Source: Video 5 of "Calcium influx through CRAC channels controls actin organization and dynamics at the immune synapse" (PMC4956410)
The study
The authors let human Jurkat T cells spread on coverslips coated with anti-CD3 antibody, which stimulates the T cell receptor and produces a synapse-like contact. They film the contact by TIRF microscopy, which shows only the region within about 200 nm of the glass, to study how the cytoskeleton, ER and calcium channels are arranged there.

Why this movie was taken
It is part of the description of microtubule and ER behaviour at the synapse. One Jurkat cell expresses F-tractin-P-tdTomato, which labels filamentous actin (left), and EB1-EGFP, which labels the tips of growing microtubules (middle); right, merge with actin red and EB1 green. The paper calls the dense outer actin band the lamellipod, the zone inside it the lamella, and the actin-poor centre the actin-depleted zone. No drug or calcium change is mentioned. Images were taken every 1 s (40 frames); no clock is printed. Scale bar 5 µm.

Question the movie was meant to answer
How do EB1-labelled microtubule tips move across the contact area, and how does their movement relate to the actin zones?

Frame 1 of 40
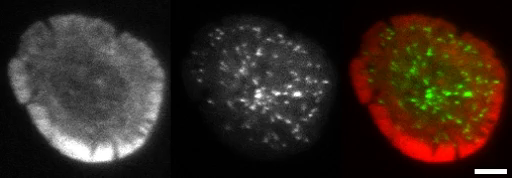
This Jurkat T cell has already spread into a broad, roughly 24 µm contact on the anti-CD3 glass and organised its cortex into the zones of a mature synapse. F-tractin reports a dense peripheral lamellipod, brightest along one arc and notched by narrow radial clefts, then a dimmer lamella and an actin-depleted centre. In T cells generally, receptor signalling drives Arp2/3-dependent branched actin assembly at the rim, and the network flows inward; myosin II contracts actin arcs in the lamella. The centrosome usually moves toward the contact, and microtubules radiate from it beneath the membrane.

EB1 binds the GTP-like cap of growing plus ends, so each short comet is a microtubule polymerising close enough to the membrane for TIRF to detect; stable, shrinking or deeper microtubules stay unseen. Many are growing at once. Comets crowd in the actin-depleted zone, with a bright, slightly off-centre cluster that probably lies near the centrosome, and others are scattered through the lamella. Some reach the lamellipod's inner border, but very few lie within the dense rim.

That distribution suggests dense actin limits microtubule entry, though one frame cannot show direction. The movie will test whether tips grow outward and whether they stop, bend or disappear at the actin boundary.

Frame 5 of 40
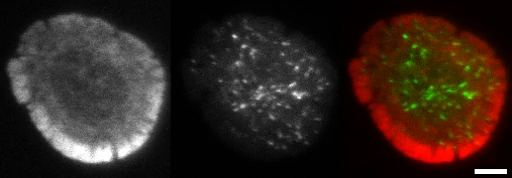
Microtubules are polymerising outward through much of the contact zone, and direction can now be read on several sides. In the sector opposite the isolated lobe of the rim, one comet travels about 1.5 µm toward the periphery in 4 s; others advance by a similar amount toward the brightest lamellipod arc and toward the side of the lobe. That is roughly 0.4 µm/s, and spread over opposite sides it suits growth from a central organising site. Many more tips cross or fade too quickly to match.

The bright off-centre cluster loosens as its comets string out into an almost continuous curved row and then separate again. Several plus ends are probably growing along a shared route or bundle. The bright patch at the row's outer end gains only about 0.5 µm and becomes forked, so it may be overlapping tips, or tips that are bending or slowed.

The actin zones persist while the cell edge still creeps forward and some clefts in the rim partly fill, probably by local assembly. Tips rarely enter the dense lamellipod, but no stop or turn at its border is clear yet.

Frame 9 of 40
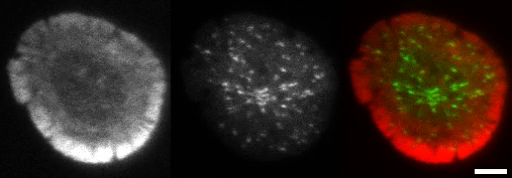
Microtubule growth continues outward through the contact, and the off-centre site is filling again with plus ends. Its hazy cluster thins, then over the last 2 s becomes a tight group of separate EB1 comets, several lying nearly parallel. A fresh round of polymerisation there, or microtubules dipping from a nearby centrosome into the TIRF zone, would look the same. One comet on the flank toward the isolated lobe shifts about 1.2 µm away from the cluster in 2 s, if it is the same tip, while others move 1.5 to 2 µm outward in 4 s toward the brightest lamellipod arc and on the flank between arc and lobe. Outward growth is now supported on opposite sides.

On the flank opposite the lobe, the curved row keeps almost the same place while comets within it advance outward, supporting a shared track. The forked patch at its outer end fades within about 2 s. Its tips probably dispersed, lost EB1 on pausing or shrinking, or left the evanescent field; nothing shows them hitting actin.

The actin zones keep their arrangement, and the dense lamellipod remains almost free of comets. No tip clearly stops or turns at its border.

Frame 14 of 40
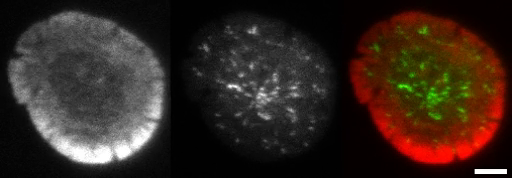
The off-centre site now behaves as a microtubule-organising focus. Its packed EB1 comets tighten into a compact core, then open over about 3 s into a star-like pattern with short rows pointing in several directions. EB1 in the ring 1.5 to 3 µm from the focus roughly doubles while the core itself hardly brightens, most clearly on the side nearest the brightest lamellipod arc, as expected if plus ends grow outward from a nearby centrosome. That favours a burst of growth over microtubules merely dipping into the TIRF zone, although tips this crowded cannot all be matched.

Toward the isolated lobe, several comets merge into a bright streak still within the actin-depleted zone. It barely advances for about 2 s, so overlapping tips on a shared path are more likely than an actin block.

Farther out, where rim actin is weaker, a small comet group gathers and lingers for about 3 s. Beside it, a thin EB1 streak lengthens along the inner border of the lamellipod at about 0.3 µm/s. These are the first hints of tips slowing and growing parallel to the rim, though successive arrivals could look alike. The actin zones keep their places while the network in the outer band flows slowly inward, as known for Arp2/3-built actin in T cell synapses (PMC5560663).

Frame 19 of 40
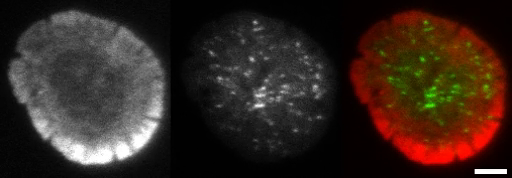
The microtubules send growing plus ends from the organising focus along rows toward the side opposite the isolated lobe, while the lobe side stays just as busy for the first few seconds. The star-like core thins within 1 to 2 s as comets leave it, then refills with a stack of nearly parallel, elongated comets, suggesting another round of growth or bundled microtubules.

Toward the lobe, the bright streak does not simply stall: its outer end stretches about 1.3 µm, then the streak dims and separate comets appear at that end, as expected if overlapping tips on one path grow apart.

At the border opposite the lobe, EB1 gathers just inside the dense lamellipod and stays there for at least 3 s. In the group near the weaker rim, the tips part company. One probable tip grows more than 1 µm outward in about 5 s, at 0.25 to 0.3 µm/s, to roughly 1.5 to 2 µm from the cell edge, where it almost stops; the other stays and lengthens along the border. Tips therefore slow or turn at the border, but some enter the outer actin first.

The actin zones persist, and clefts sharpen in parts of the rim, probably through local differences in actin assembly or retraction. No comet reaches the cell edge.

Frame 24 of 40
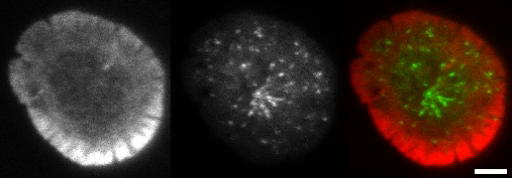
The organising focus sends out another round of microtubule growth, now resolved as an aster. Over about 3 s the stack of parallel comets condenses near the focus, then opens into a fan of nearly continuous EB1 rows, directed mainly away from the isolated lobe and toward the brightest lamellipod arc. Successive plus ends are probably following shared tracks from a nearby centrosome. On one flank, a probable single tip moves about 2 µm outward in 5 s, again near 0.4 µm/s.

The earlier gathering inside the rim opposite the isolated lobe briefly forms a row leading outward, then thins within 1 to 2 s without comets filling the lamellipod. Tips just inside the rim now make almost no outward progress, while those in the interior advance at about 0.3 µm/s. They may be pausing, turning or being held by the inward-moving network, which fits an actin barrier but does not prove one.

A small F-tractin streak builds up steadily through these 5 s at the margin of the actin-depleted centre and is still bright at the end. It may be a local filament bundle forming or being drawn in from the lamella; no comet clearly responds to it. The main actin zones keep their arrangement.

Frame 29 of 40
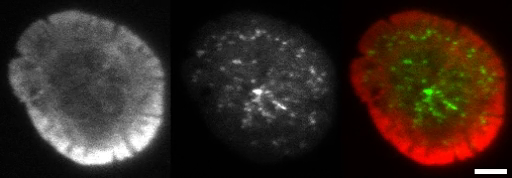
The microtubule aster tightens around a compact, persistent focus while sending plus ends mainly toward the side opposite the isolated lobe. EB1 at the focus condenses within about 1 s and brightens further by the end, probably from many new tips overlapping near the centrosome, although a slight approach to the membrane could also brighten it. The fan thins into one dominant row whose comets merge into a long streak. A leading tip on this route advances about 1.7 µm in 3 s, if matched correctly, with others following as if on a shared track.

Opposite the brightest lamellipod arc, scattered tips line up over the last 2 to 3 s into a broken row running roughly parallel to the rim. Tips at this border gain almost nothing outward and shift more sideways than outward, while some comets in the row hold their place. This fits microtubules that stop or bend along the actin border, though neighbouring arrivals could form the same pattern.

The small F-tractin streak at the margin of the depleted centre dims to a little over half its peak without moving, suggesting a transient filament bundle. The main actin zones persist, and the dense lamellipod stays nearly free of comets.

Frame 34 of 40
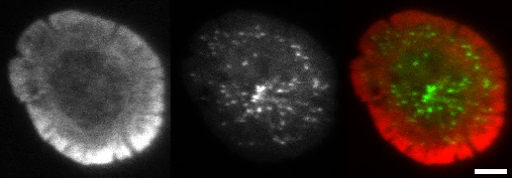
The microtubule aster switches from one dominant track to growth across a broad fan. The long EB1 streak stretches outward for about 1 s, then dims and breaks into separate comets, as expected when a closely spaced group of plus ends grows apart or drops its EB1 caps. Over the next 3 s, several roughly parallel rows replace it, pointing mainly away from the isolated lobe, and shorter comets appear on the opposite flank. The focus loosens into two adjacent bright parts, probably a new batch of tips leaving the centrosomal region rather than the organising site dividing.

The row along the rim now extends around the side opposite the isolated lobe as an evenly spaced chain. It stays just inside the lamellipod for 2 to 3 s before becoming patchier. One probable tip in it shifts about 1.5 µm in 3 s, partly along the border. This strengthens the case for deflection, although replacement by neighbouring tips remains possible. The actin zones hold steady, and comets do not populate the dense rim.

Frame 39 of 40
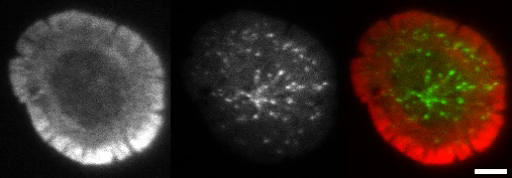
The microtubule aster opens into its clearest star shape yet as a batch of plus ends leaves the organising focus. The two bright parts stretch into rows within about 2 s, then the core dims to little more than half as comets spread around it, mostly away from the isolated lobe, with shorter rows toward it. This supports a split between batches of tips, not a dividing centrosome. One probable tip on a diagonal row advances about 1 µm in 2 s, so outward polymerisation explains the opening better than a change in focus height.

Just inside the rim, on the flank between the side opposite the lobe and the side opposite the brightest arc, comets pack into a short arc parallel to the border for about 2 s, then loosen, again fitting deflection or slowing. Farther along, a comet lies about 1.5 µm from the cell edge, within the local lamellipod, where F-tractin is dimmer than in the brightest arc but still dense. The lamellipod is therefore a partial barrier rather than an absolute one, and how far a tip gets does not simply follow F-tractin brightness.

The actin zones keep their arrangement, and faint concentric F-tractin arcs line the depleted centre, resembling the actomyosin arcs described in Jurkat lamellae (PMC5560663).

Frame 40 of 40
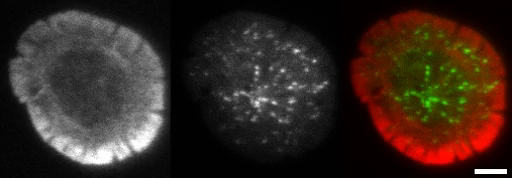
The microtubules continue the outward burst, and this last second shows tips leaving the organising focus separately. The diagonal row dims near the focus while its probable leading comet moves about 0.4 µm farther out, matching the earlier growth rate. A neighbouring row resolves into three spaced comets, probably successive plus ends on a shared track, and a tip on another flank also advances outward. The focus keeps bright, crowded EB1, so it has not emptied.

Near the actin border, the brightest probable tips move 0.2 µm or less. The comet in the outer actin also barely advances and stays short of the cell edge. That contrast fits slowing within the outer actin, but one second is short and tips could be mismatched.

Overall, the movie supports repeated growth from a probable centrosome beneath the actin-depleted zone, spreading through the lamella and mostly stalling or turning near the lamellipod. The actin zones keep their arrangement although the cell edge has crept outward and the network beneath it flows inward. The barrier itself is inferred, since actin was never perturbed.

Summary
The Jurkat cell holds a spread, synapse-like contact for 39 s, with a dense actin lamellipod, a dimmer lamella and an actin-depleted centre. The arrangement persists but is not static. The contact grows by about 6%, mostly in the first 25 to 30 s, with local edge advances up to about 0.8 µm. F-tractin features move inward at about 0.1 µm/s in most of the outer band and 0.03 to 0.06 µm/s in the lamella. Beneath this cortex, microtubules grow from an off-centre focus in the actin-depleted zone, probably near the centrosome. EB1 marks only growing ends close to the membrane, so pausing, shrinking or deeper microtubules are unseen.

At 0 s comets crowd the focus and scatter through the lamella, and outward growth is already readable on several sides by 4 s. From about 10 s the focus repeatedly condenses and opens, as a star by 13 s, a fan of rows at 23 s, mainly one track at 28 s, a broader fan at 33 s and a wide star at 38–39 s. Comets in the interior advance outward at about 0.2 to 0.3 µm/s on average, and clear single tips at about 0.3 to 0.6 µm/s; successive comets often seem to share tracks. About 2.5 to 4 µm from the cell edge outward progress nearly stops. There comets gather, stay for many seconds, line up along the border or fade. A few go on to about 1.5 µm from the edge, and none clearly reaches it.

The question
The movie answers much of it. Microtubule tips grow outward from the focus through the actin-depleted zone and lamella (frames 14, 24 and 39–40). In clearly directed tracks, motion is almost entirely outward in the interior, but about 40% sideways near the border, and none is clearly inward. Typical outward speed falls from about 0.26 µm/s at 5–7 µm from the edge to about 0.04 µm/s at 2.5–4 µm, where comets are locally most crowded. Gatherings at the border (frame 19) and rows parallel to it (frames 29–34) fit stopping and turning, but I could not follow one tip convincingly through a complete turn. Exclusion is not absolute: one tip advances into the weaker outer actin (frames 14–19) and another lies within the local lamellipod (frames 39–40). Comets in the outermost 0.5–2 µm are about four times sparser than just inside it on every side, although F-tractin in the brightest arc is more than twice that of the opposite rim. So exclusion does not simply follow F-tractin brightness; inward flow, network architecture or distance from the edge could matter as well. Because actin was not perturbed, the movie shows a spatial relationship, not a cause.

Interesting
1. The focus fills and opens repeatedly (frames 14, 24, 34, 39). Microtubule nucleation or rescue may come in bursts, or the focus may shift in height. I am moderately sure of the pattern, not of a rhythm. Longer, faster imaging with a centrosome marker and a whole-microtubule label would test this.

2. Growth from the focus favours the side opposite the isolated lobe, with about 1.6 times more comet signal on average, although the lobe side briefly leads around frames 16–17. Bundles or centrosome orientation could bias it, though tilt could hide tips on the other side. I am fairly sure of the bias for this cell only. Three-dimensional imaging of tubulin and EB1 across many cells would test it.

3. A small gap behind the isolated lobe is dark in F-tractin and also in the diffuse EB1 signal, which is already low there in frame 1 and about half its surroundings later (frames 24, 34, 40). Loss from both labels points to membrane lifted off the glass, or an organelle excluding cytoplasm, rather than actin disassembly alone. I am sure of the double loss and unsure which of the two it is. A membrane dye or interference reflection would separate them.

4. Tips keep EB1 while hardly moving outward at the border, so they may still be growing. Inward flow of about 0.1 µm/s is too slow to cancel growth of 0.3 µm/s alone, so tips probably also slow or grow sideways. In T cells, flow and microtubule tip entry have been reported to be negatively correlated (PMC8966475). Stopping flow while leaving the actin band in place would test this.

